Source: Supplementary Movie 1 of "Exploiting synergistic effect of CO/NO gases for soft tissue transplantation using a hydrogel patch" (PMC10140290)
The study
The authors make a hydrogel patch (CN-Patch) carrying a carbon monoxide donor (CORM-3) and a nitric oxide donor (GSNO), and test it in skin flaps on the backs of anaesthetised male Sprague Dawley rats. The flap is lifted and stays connected to the body only by the deep circumflex iliac artery. "Choke zones" are the regions where the territories of neighbouring arteries meet.

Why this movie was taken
To monitor flap blood flow in real time during surgery. It is a single-panel laser speckle recording of flap choke zones after administration. The treatment is not named in the caption or the frames; it is probably the CN-Patch, but this is unsure. Colour is the perfusion signal on a printed scale from 0 (black/dark blue) through cyan, green and yellow to 300 (red); no dye or fluorescent marker is described. Scale bar 1 cm. No clock is printed; the paper's related measurements cover about 30 min, but the movie's own duration is not stated.

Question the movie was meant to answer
Does the perfusion signal in the flap change over time after administration, and if so, where and how?

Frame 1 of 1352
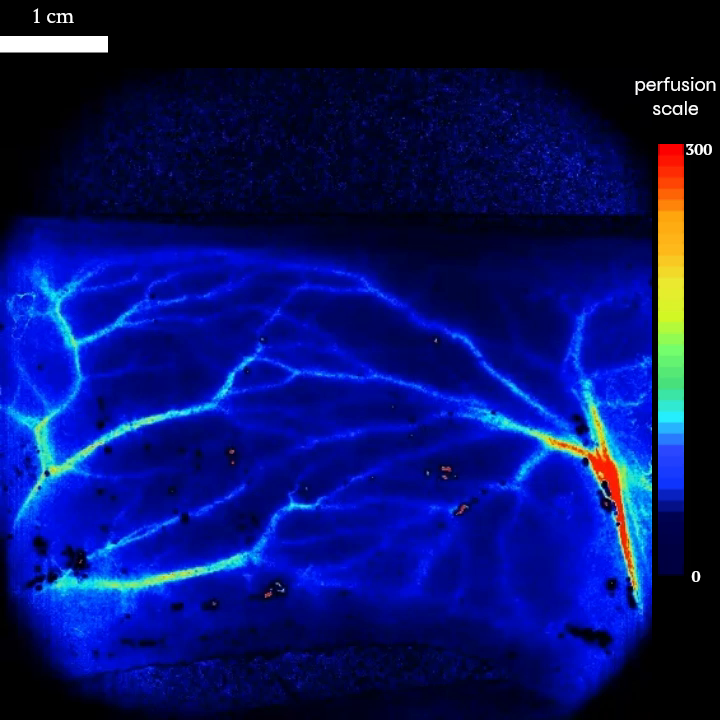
The skin flap is living on one inflow: blood enters through what is probably the deep circumflex iliac pedicle, the thick trunk at one edge where perfusion reaches the top of the scale, and spreads through fanning branches. Laser speckle gets its contrast from moving red cells, so it reports relative flow without distinguishing arteries from veins. Beyond the pedicle, the branches thin and their signal drops to the low end of the scale across mid-flap. They then join wider vessels with intermediate signal on the far side, which likely belong to neighbouring territories cut off from their own sources. The slender links between are the probable choke zones.

Choke vessels are known to be narrow connections whose smooth-muscle tone limits flow between territories. Because resistance rises steeply as radius falls, slight dilation could carry much more blood. NO, and more weakly CO, activate soluble guanylate cyclase in smooth muscle; the resulting cGMP relaxes the vessel, and CO can also open potassium channels. If donors were given here, the test is whether these links open.

For now, the network is connected and perfused, with strong inflow, weak mid-flap flow and dim tissue between branches. One frame cannot separate constriction from naturally small calibre, nor show whether any drug has begun acting.

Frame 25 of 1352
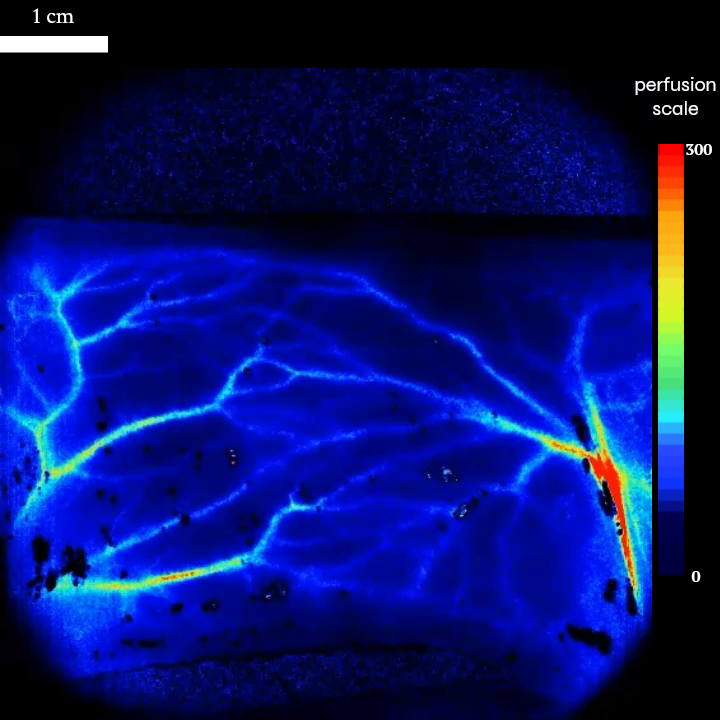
The flap circulation is mostly holding its starting state. The pedicle trunk stays at the top of the scale, the same branches fan out from it, and the mid-flap links stay at the low end with no new connection between territories. If a vasodilator is present, it has not yet opened the choke vessels enough to show.

The exception is a small, uneven shift on the far side. The inner stretch of the lower far-side vessel rises over successive perfusion images, from about mid-scale toward two-thirds of the scale, and its fork follows. The middle far-side vessel gains slightly where it joins the edge trunk. The branch running up from the pedicle and the fine link to the uppermost branch weaken a little. Because some vessels gain as others lose, small shifts in local arteriolar tone would fit better than a flap-wide pressure rise. The change is still brief, though, and a slight shift in tissue position or surface wetness could also alter the speckle signal.

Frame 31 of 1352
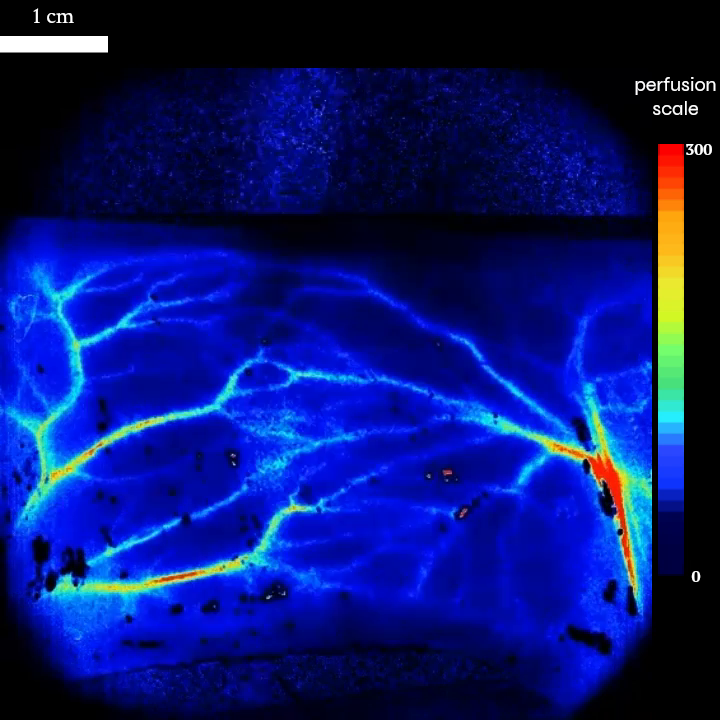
The flap now carries a stronger signal through its middle and lower networks. The pedicle is already at the top of the scale, so the recording cannot tell lower resistance downstream from more inflow. The middle far-side vessel climbs from mid-scale toward the upper range, and the lower one extends its earlier gain with a longer high-flow core. Between them, the central links strengthen and the surrounding mid-flap tissue takes on a diffuse glow, as if small vessels were filling too. Relaxing smooth muscle in choke vessels, perhaps through NO and cGMP, could do this, but the drug link is a guess.

The response is uneven: the branches near the pedicle gain only slightly, and the uppermost links fade toward background, possibly because flow has moved to easier routes. Caution is needed in mid-flap, because a band of non-flap background in line with it brightens too, so a covering, fluid or motion may add to the glow. The far-side rise, away from that band, is better evidence for a real flow change.

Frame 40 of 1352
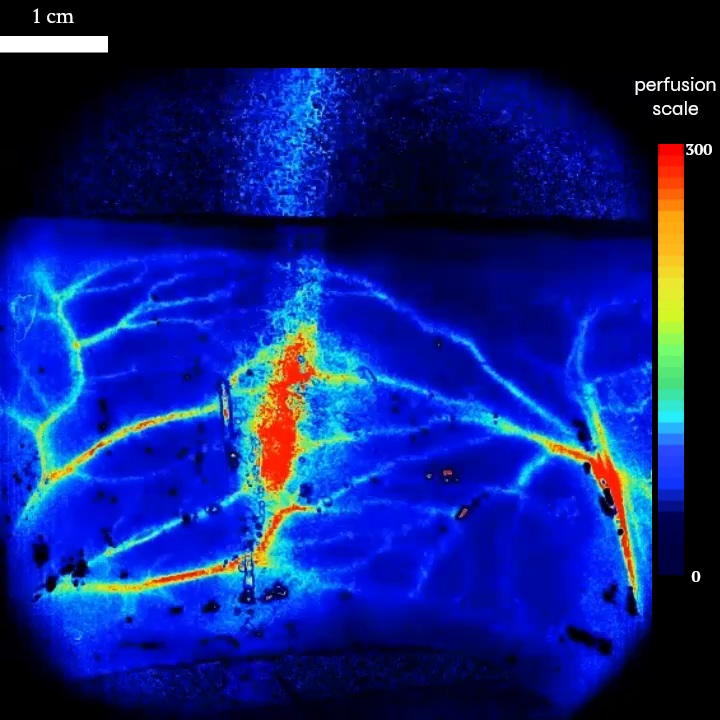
The choke region itself now gives a signal at the top of the scale, but most of this is probably not blood flow. From one perfusion image to the next, a patch of maximal signal appears across mid-flap. It ignores vessel branching, and the band in line with it strengthens on the bloodless background beyond the flap edge, where no red cells can move. New straight-edged glare and dropouts along one side suggest a wet sheet or gel, possibly the patch; tissue or surface motion is known to raise the speckle reading without any change in flow (PMC5373607). My earlier idea that small vessels were filling in mid-flap is therefore weakened; that glow was probably the start of this effect.

Real flow is better judged outside the band. The pedicle and its near branches change little, while the middle far-side vessel gains by about a quarter to a third, into the upper range, and the lower one stays high. Downstream dilation remains possible, but the lower vessel's angled stem at the band's edge, now near maximum, cannot be trusted. True choke-vessel opening should persist along vessel paths as the band fades.

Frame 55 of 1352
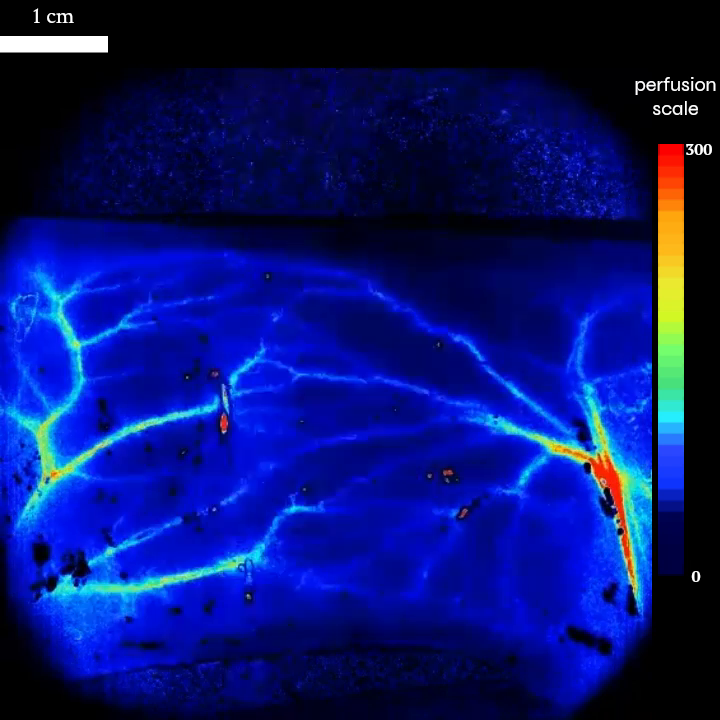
The choke vessels have not stayed open: with the mid-flap patch gone, the links between territories are again slender and low in signal. The patch collapses first, leaving a faint band while the far-side vessels stay high. Then the band's remnant and much of the far-side signal fall together, with the lower vessel dropping from the upper range to mid-scale and the middle one losing most of its high-flow core. Fine far-side twigs and mid-flap links dim too.

Because the far-side rise ended along with the band on bloodless background, I was wrong to treat that rise as clearly better evidence of flow; motion or a wet covering probably contributed. A brief dilation followed by returning smooth-muscle tone remains possible, since the fall follows vessels well outside the band. The pedicle stays at the top of the scale, so major inflow loss is unlikely, though saturation could hide a smaller drop. No sustained NO- or CO-driven opening is evident yet.

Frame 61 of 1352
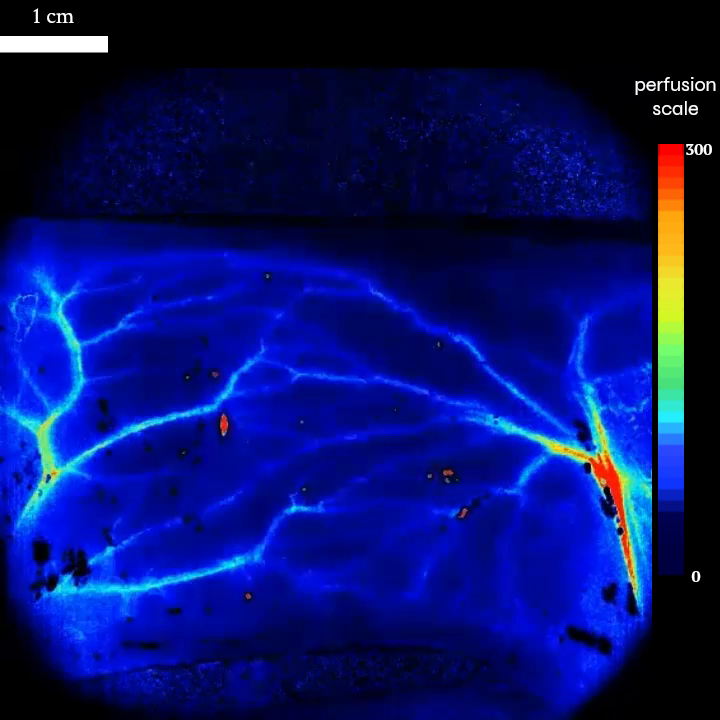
The far-side vessels are still losing signal while the pedicle supplying the flap stays at the top of the scale. The middle and lower vessels slip from mid-scale to roughly a third of the range, and the fine vessel between them and the side twigs dim too. The last trace of the band on the bloodless background disappears in the same step, and glare and dropouts over the same vessels clear. The fall is therefore hard to credit to blood flow alone: a settling wet surface or the end of movement could explain much of it. Returning smooth-muscle tone remains possible, because the edge trunk and the near-pedicle branches dim only slightly while the middle and lower vessels lose much more.

The clearing shows the middle vessel running unbroken into its angled link, so its earlier gap was glare, not interrupted flow. A faint thread also continues from there toward the uppermost branch. The choke connections are therefore still perfused, but they remain narrow and low in signal, with no sign yet of lasting NO- or CO-driven opening.

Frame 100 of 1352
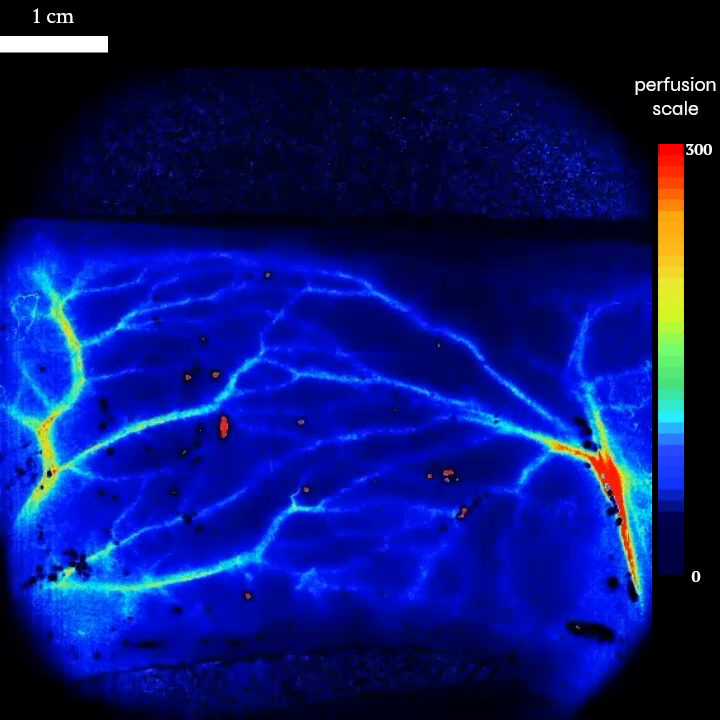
The choke vessels now appear to carry more blood, and this is the first rise that follows vessel paths without the mid-flap band. After a flat or slightly falling stretch, the far-side network climbs over several perfusion images. Its edge trunk leads, going from about 40% to well past half of the scale, while the middle and lower vessels only begin to recover. The links toward the uppermost and central pedicle branches strengthen, and fine twigs emerge around the lower vessel's fork, partly bridging toward the pedicle side.

Inflow is not unchanged: the thick first branch off the pedicle regains its high-flow core. Its outer part, the short side branch and the uppermost branch stay nearly flat, however, whereas higher arterial pressure should lift them too. The pattern therefore fits falling resistance downstream somewhat better, probably from relaxing arteriolar smooth muscle. NO- or CO-driven cGMP signalling could do this, but so could recovery from handling.

The earlier fall therefore did not mark a lasting return of tone. Vessel edges also sharpen and glare dropouts shrink, so a settling tissue surface may contribute, although the bloodless background beyond the flap's upper edge does not brighten. The links remain low on the scale, so any opening is modest and its persistence untested.

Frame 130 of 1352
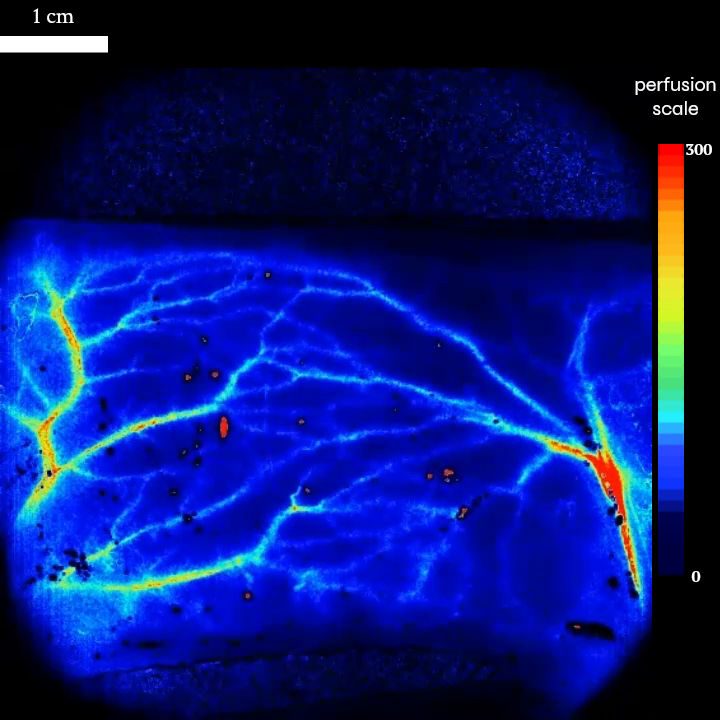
The rise in downstream flow is persisting and building, which makes falling resistance in the choke network more convincing. The far-side edge trunk climbs by about a third and the middle and lower vessels by a third or more, stepping up with each new perfusion image and not yet levelling off. The fork at the lower vessel's tip reaches about mid-scale, and fine links and twigs leading from it toward the pedicle side become easier to trace. Bloodless background stays flat, so a settling surface explains less than I suggested before, though a few glare dropouts return.

If the pedicle is truly the only inlet, extra far-side flow must cross the links. Many narrow links opening slightly in parallel could supply it while each stays low on the scale. The short side branch beside the pedicle and the branch running up from it barely change, so the gain is still mainly a far-side one. That argues somewhat against a general pressure rise, which should lift them as well. Smooth-muscle relaxation through NO or CO is plausible, but the pedicle's saturation still hides its own flow.

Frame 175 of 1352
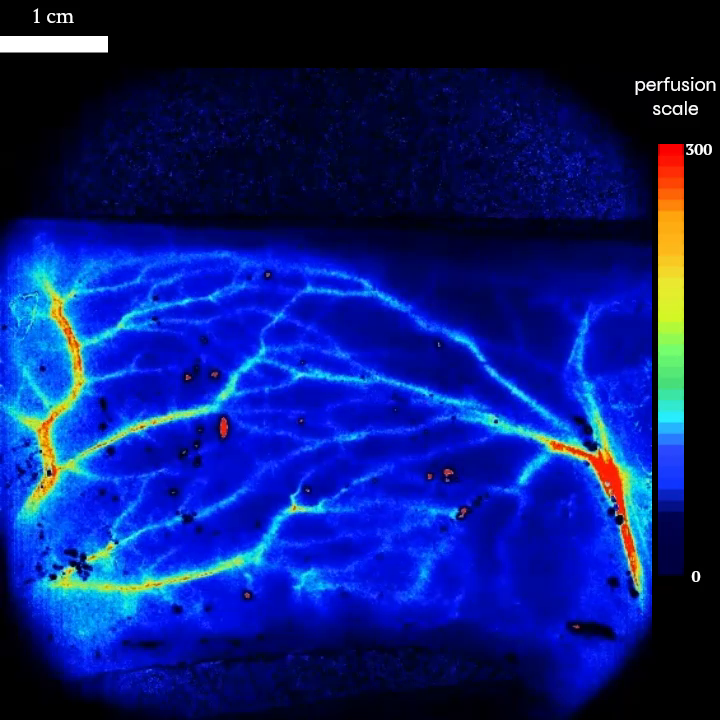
The flap is holding its higher flow and adding to it, now slightly on the inflow side too. The thick first branch off the pedicle, which is not fully saturated, gains a stronger upper-range core. If the pedicle is the only inlet, extra far-side flow should appear there, so this supports more blood crossing the choke links. It does not separate falling resistance from rising arterial pressure, which would also lift both ends.

The far-side edge trunk strengthens most and moves well into the upper range. The lower vessel's fork climbs past mid-scale, while the middle and lower vessels add only a little, so the gain is uneven and may reflect local differences in tone. Mid-flap tissue also brightens faintly between the links, possibly as small vessels fill, while the bloodless background stays flat. The links follow the same paths and stay low on the scale, with no new connection. Slow smooth-muscle relaxation by NO or CO fits, but remains a guess.

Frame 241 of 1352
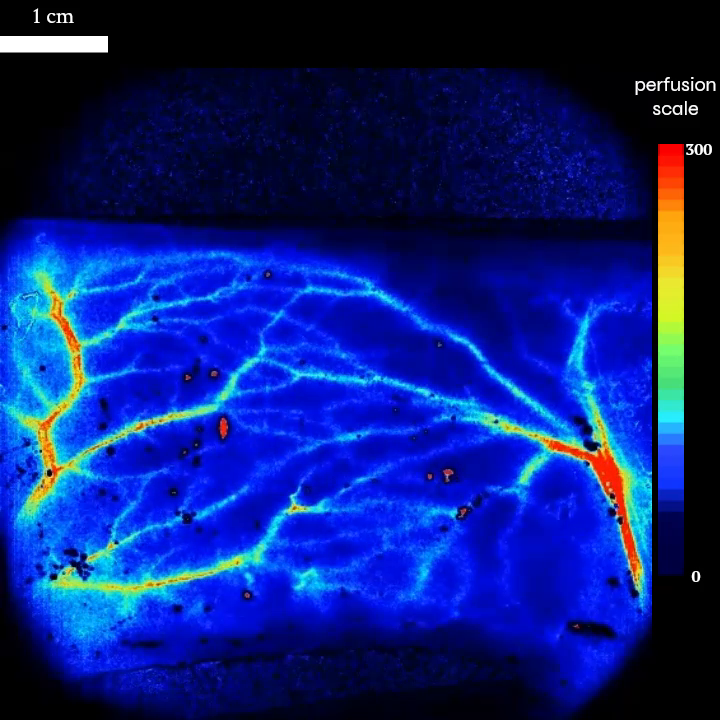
The flap is now gaining flow mainly on its inflow side, while the far-side vessels mostly hold their earlier rise. The pedicle's thick first branch carries its high-flow core further toward mid-flap, and the short side branch climbs from the low range to about mid-scale. The branch running up from the pedicle also strengthens a little, with fine twigs clearer at its tip. These gains build gradually along vessel paths while the bloodless background stays flat, so real flow is the better reading.

These pedicle branches lag the far-side trunk, which had already climbed before they moved. Branches feeding different areas now rise together, which fits a shared cause: higher arterial pressure, relaxation of the pedicle artery itself, or wider smooth-muscle relaxation, perhaps through NO or CO. The lag fits less well with pressure as the only cause from the start. Far-side gains are slight, limited to the edge trunk and the middle vessel's core, and the choke links stay slender and low on the scale. Little further choke opening is therefore evident, although the earlier gain is being sustained.

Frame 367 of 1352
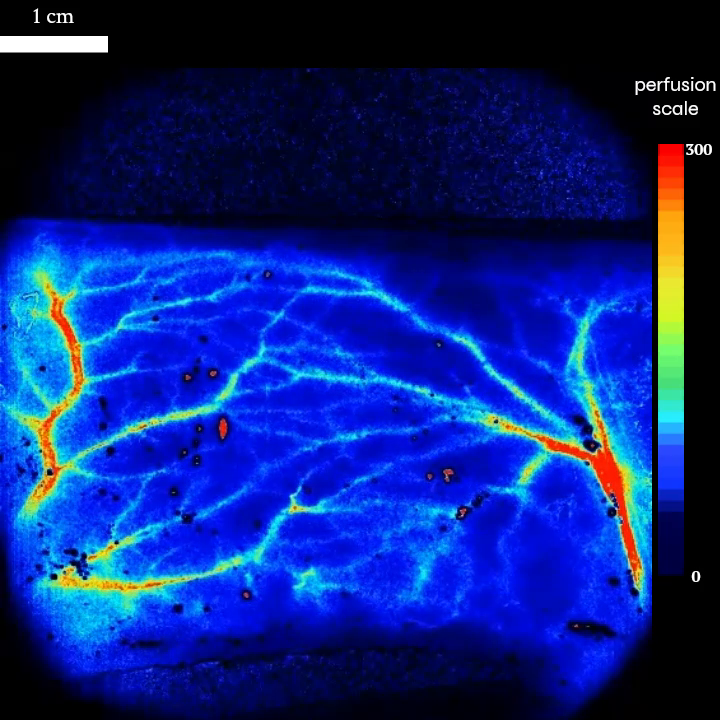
The branches near the pedicle keep gaining flow slowly, while the choke links between territories change little. The outer part of the thick first branch moves well into the upper range, the branch running up from the pedicle rises toward mid-scale, the short side branch passes mid-scale, and the uppermost branch strengthens on its pedicle side. The rise is gradual and follows vessel paths, and the bloodless background stays flat, so real flow remains the better reading.

Far-side changes are mixed. The outer part of the lower vessel rises clearly, from a little over mid-scale into the upper range, and the edge trunk gains a little, but the lower vessel's inner part hardly changes and the middle vessel's core weakens. Fine links toward the uppermost branch and across mid-flap gain almost nothing. The choke links therefore probably still limit how much added inflow crosses, unless small vessels too fine to resolve carry it. Branches leading away from the links rise too, so higher arterial pressure or relaxation of the pedicle's own arteries fits better than selective choke opening. NO or CO could relax those arteries, but this recording cannot separate that from pressure.

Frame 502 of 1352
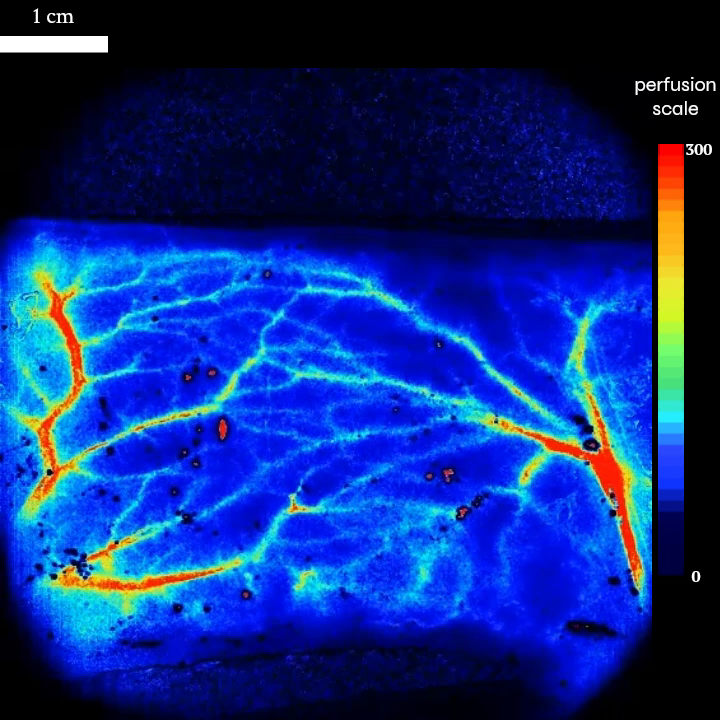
The far-side territories are gaining flow again, together with the pedicle branches, so more blood is probably crossing the choke network. The lower far-side vessel's core rises to the top of the scale along much of its length, the middle vessel recovers and moves into the upper range, and the edge trunk's core widens. The uppermost branch and the branch running up from the pedicle also strengthen. Tissue in the lower flap brightens diffusely, which would fit small vessels filling, while bloodless background stays nearly flat.

The middle vessel's recovery weakens my last suggestion that the links were holding back added inflow. The links themselves remain slender, low on the scale and without a clear new route. Slight dilation of many links in parallel could suffice, perhaps through NO or CO acting on smooth muscle, but a gradual, flap-wide rise also fits higher arterial pressure.

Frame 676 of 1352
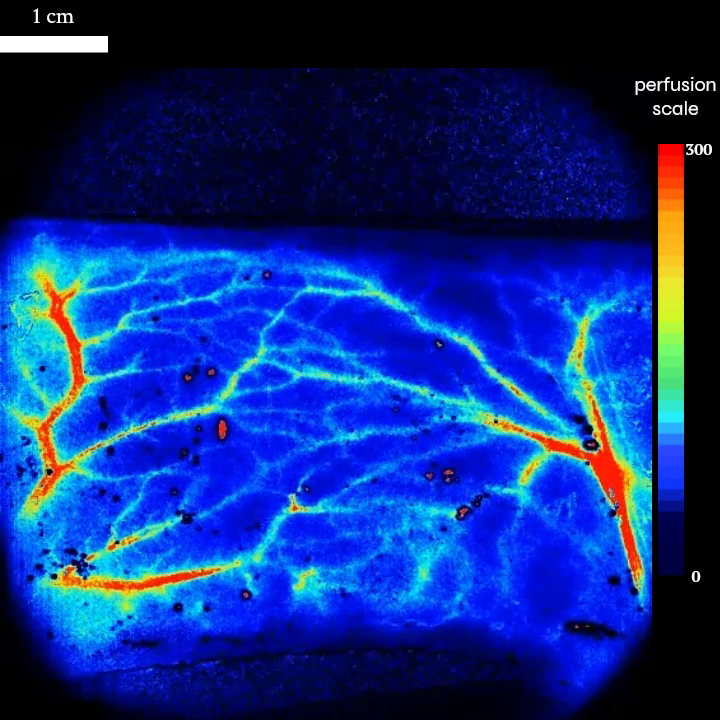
The flap circulation has largely levelled off, holding its raised flow across both the pedicle and far-side territories, though one pedicle branch is still gaining. The pedicle, edge trunk and lower far-side vessel stay at the top of the scale, where further rises would be hidden. The short side branch, the thick first branch's outer part and the choke links are unsaturated and nearly flat, so most of the plateau is probably real. The branch running up from the pedicle strengthens clearly, by a fifth or more, and the uppermost branch gains slightly. The middle far-side vessel loses part of its core toward its angled link, while the thin vessel just above the lower one ends a little stronger.

A hold this long fits vessel tone and driving pressure having reached a new balance, and makes a brief rebound from handling less likely. Because one branch gains while part of the middle vessel fades, tone is probably still shifting locally. Continued NO or CO release could keep smooth muscle relaxed, but stable higher arterial pressure would look the same. The choke links remain slender, with no new connection, so the sustained flow still crosses existing routes.

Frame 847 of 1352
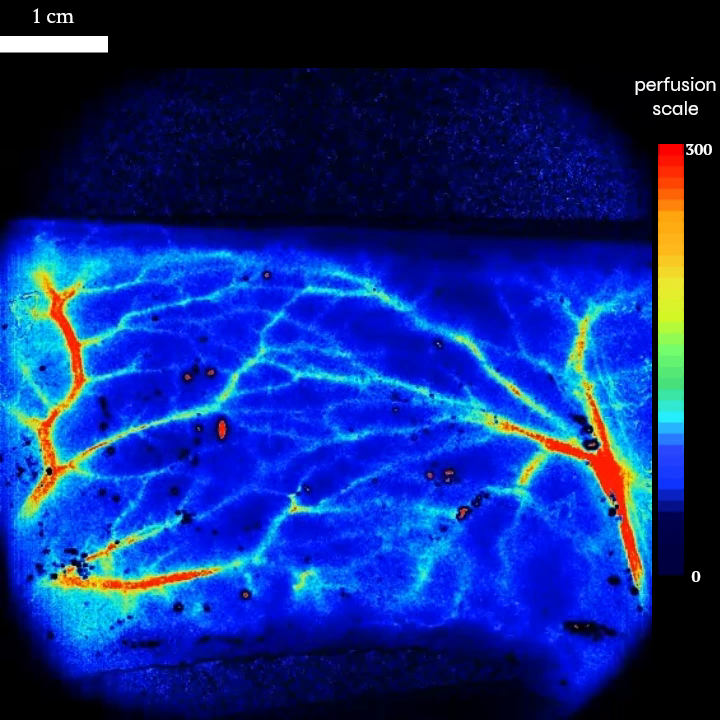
The flap dips across its whole network and then recovers in part, with the deepest loss in the choke region and its downstream vessels. The signal falls for most of the interval to a low near frame 805, then climbs back partway. At the low, the middle far-side vessel and its angled link have slipped toward low-to-mid scale, the lower vessel's fork has lost about a third of its peak signal, and tissue between the links has darkened. The lower vessel's high-flow core shortens, then largely returns. Bloodless background stays flat, so a real change in flow is likely.

My plateau reading was therefore too settled: the middle vessel's weakening then was probably the start of this decline. Branches near the pedicle reach their low at about the same time, but fall only slightly, so the loss grows with distance across the choke zone. Shared timing fits a brief pressure drop; the deeper loss in mid-flap fits partial return of smooth-muscle tone, perhaps as NO or CO signalling wanes. No link closes, and much of the earlier gain remains.

